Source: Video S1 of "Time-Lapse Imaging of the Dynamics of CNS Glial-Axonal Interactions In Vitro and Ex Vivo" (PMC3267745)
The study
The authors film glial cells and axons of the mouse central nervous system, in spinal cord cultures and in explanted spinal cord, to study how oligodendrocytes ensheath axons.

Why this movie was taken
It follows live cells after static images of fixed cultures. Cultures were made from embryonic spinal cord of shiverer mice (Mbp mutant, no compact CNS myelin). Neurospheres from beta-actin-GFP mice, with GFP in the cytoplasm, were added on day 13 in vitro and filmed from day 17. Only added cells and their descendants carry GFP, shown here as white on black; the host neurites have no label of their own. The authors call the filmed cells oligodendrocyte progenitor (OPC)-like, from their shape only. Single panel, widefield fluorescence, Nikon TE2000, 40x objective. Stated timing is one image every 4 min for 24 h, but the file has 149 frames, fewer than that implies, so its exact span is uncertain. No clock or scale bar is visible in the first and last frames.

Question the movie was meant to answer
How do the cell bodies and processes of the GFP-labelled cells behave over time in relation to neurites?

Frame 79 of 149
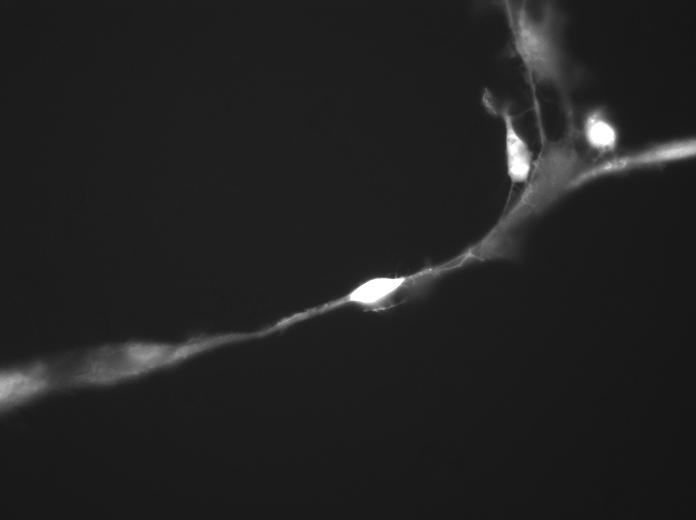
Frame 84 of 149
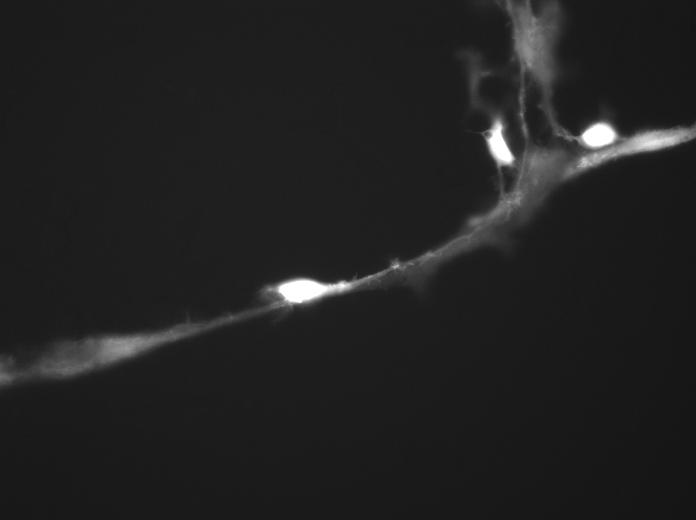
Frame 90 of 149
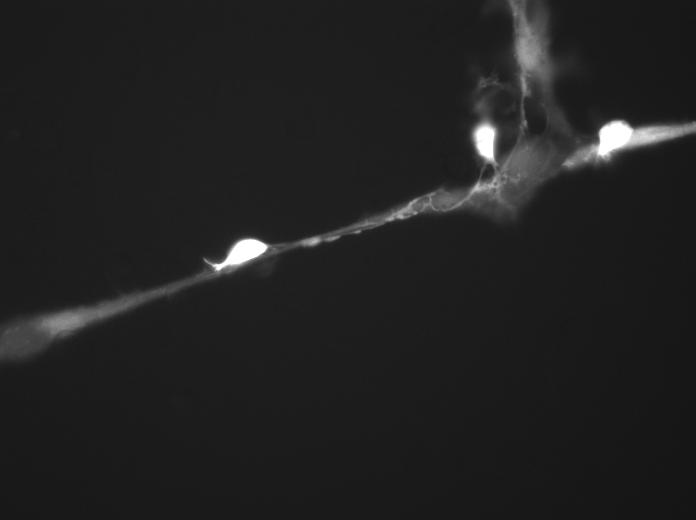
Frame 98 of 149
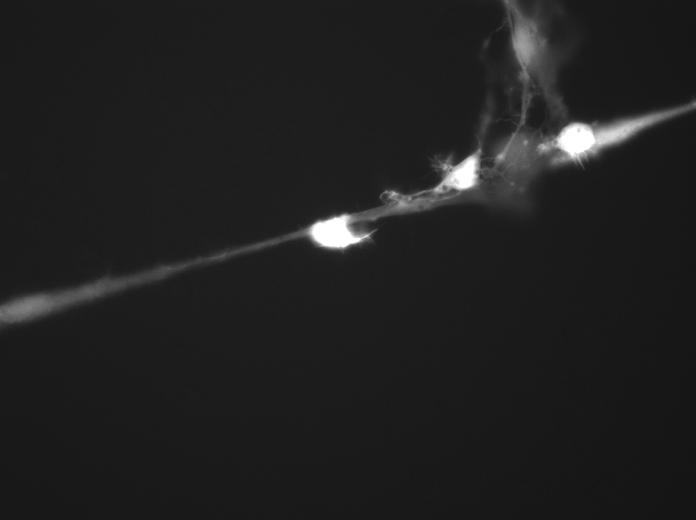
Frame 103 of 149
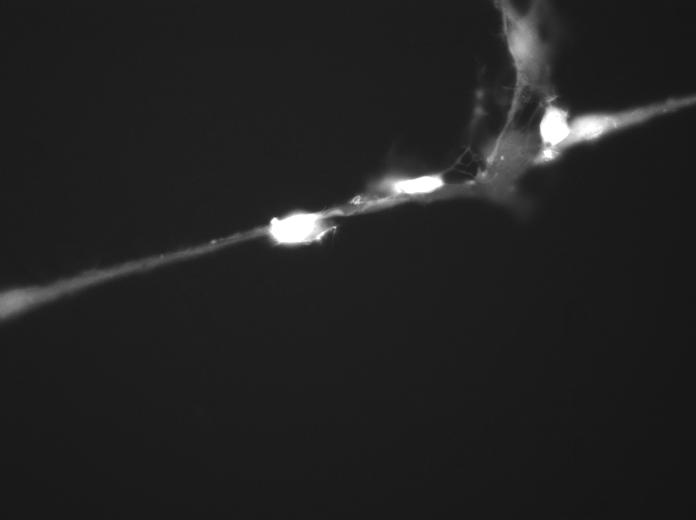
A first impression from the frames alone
Far-apart cells converge after their processes appear to join along the bundle. Seen: at 84-85 the somata are several body lengths apart and only a faint strand lies between them. By 89-90 a bright kinked strand and mesh runs from the rounder cell's rear threads toward the spindle cell. By 94-98 the spindle cell has reversed toward the upper cluster and the rounder cell has descended onto the tract, so both approach. The strand then becomes less distinct. Established: OPC processes are usually described as repelling each other on contact. Inference: process-to-process contact may trigger mutual retraction and draw the somata together, a contact attraction or mechanical tether instead of repulsion. One event only, and process ownership is uncertain, so coincidence is a real alternative.

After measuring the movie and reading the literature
Two glial cells part and come together repeatedly
One pair of labelled glial cells on a nerve bundle comes back together after a thin process between them brightens, but the same pair had already parted and returned before, so this single movie does not show that the contact drew them in.

First, the limits. A claim of attraction needs many pairs, two membrane colours and a cut strand; none is available. Everything below concerns one pair in one movie.

The first reader saw two bright OPC-like cells far apart at frame 84, then a strand between them, then both approaching. The approach is real: separation is about 245 px at frame 84, 264 at 90, 145 at 98 and 37 at 115, and the cells' motion survives landmark correction. A beaded, kinked strand brightens between 87 and 90.

Details change the reading. By eye the brightening comes mostly from the spindle cell's own right-hand process. A fainter strand and the rounder cell's threads were there before, and dim GFP on the tract prevents dating a contact. The spindle retreats for about three more frames before turning, then pushes a veil to the right. The strand is bent, not taut. The spindle makes most of the early approach, then backs away at 98-102 while the rounder cell follows.

The same pair serves as its own comparison. It has separation maxima at frames 16, 37, 52, 71 and 91; earlier approaches close at 14-23 px per frame, against 20 here. Process overlap at 66-69 and a strand at 76-84 accompany parting. 

Some evidence goes the other way. Strand brightening accompanies three of four large turns (16, 37-40, 87-89; not 71), with one clear brightening (31) followed by further parting. Raw strand brightness, adjusted for distance, predicts later closing (partial r about -0.4, shift p at most 0.02), although background-subtracted contrast does not (p 0.09-0.15) and unadjusted correlations are weak. With few cycles, nine overlapping tests and soma glow, this is a hint. It could equally mean that a cell extends a process before moving; yet side-process brightness did not predict the spindle's motion either. I raised attraction slightly, and still infer back-and-forth migration on a confining track as likelier.

S2 and S3 offer no moving pair. The paper already displays this moment: Fig. 3A-E matches frames 89-93, with arrows on this strand, read as processes spiralling round neurites, and Fig. 3J plots both back-and-forth tracks. It does not discuss convergence in the passages read. OPC migration is known to be saltatory, and reviewed work describes repulsion on contact. What remains beyond print is one pair's distance record.

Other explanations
1. Contact attraction triggered by process meeting, about 12%. For: brightening (87-90) then turn (91-92); 3 of 4 large turns with brightening; negative adjusted raw-brightness correlation. Against: spindle keeps retreating after brightening, overlap during parting, one large turn (71) without brightening and one brightening (31) without approach, no significant contrast effect, later spindle retreat at 98-102.
2. Spindle reuses its own trailing process or shared track and the other cell is irrelevant, about 8%; overlaps the best reading. For: the soma advances along its own right-hand process at 92-97, as at 72-75. Against: process brightness on either side did not predict its motion.
3. Mechanical tether, about 5%. For: strand continuous along the tract. Against: strand kinked and meshed, not taut, at 88-92; broad veil pushed right at 92-95; motions not simultaneous.
4. Drift or tract straightening, about 3%. For: tract changes shape at 86-87. Against: approach survives landmark referencing and is a cell-to-cell distance.

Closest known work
Nearest: PMC3267745 (source, opened in passages and figures): same cells, strand and back-and-forth soma tracks, shown in Fig. 3A-E and 3J. What is left: the pair's distance over time and its repeated re-approach, measured here in one pair only.
PMC3648797 (Happel 2013, opened): OPCs move in a saltatory manner and swell at the soma front before moving; same kind of motion, no cell-cell contact analysis.
PMC8766310 (tiling review, opened): OPC-OPC contact leads both to retract and move apart; opposite of the proposal.
PMC8473979 (Met in zebrafish OPC migration, opened): lists contact-mediated repulsion; no attraction.
PMC13542502 (OPC-neuroblast contacts, opened): contact transiently speeds OPCs; heterotypic, no OPC-OPC contacts seen.
PMC3272547 (neural crest coattraction) and PMC4181976 (OPC-motor exit glia inhibition): abstracts only; concepts in other pairings.
PMC3807738 (Hughes 2013): tried, not in the open collection.

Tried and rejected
Ridge-continuity score to date contact: near 1.00 in every frame, uninformative. Path-intensity kymograph: brightening at 87-90 but no gap closing. Hub template tracking jumps before frame 70, so the upper soma was the reference. Separations after 115, and merged frames, were discarded or set to zero. Strand brightness versus later closing: mixed result, partly against my reading. Side-process brightness versus spindle motion: nothing found, but with only one cell and no clear positive control this is a weak negative. Cell identity across merges in frames 1-61 is not guaranteed; pair distance does not need it. Searches for OPC-OPC attraction found no case.

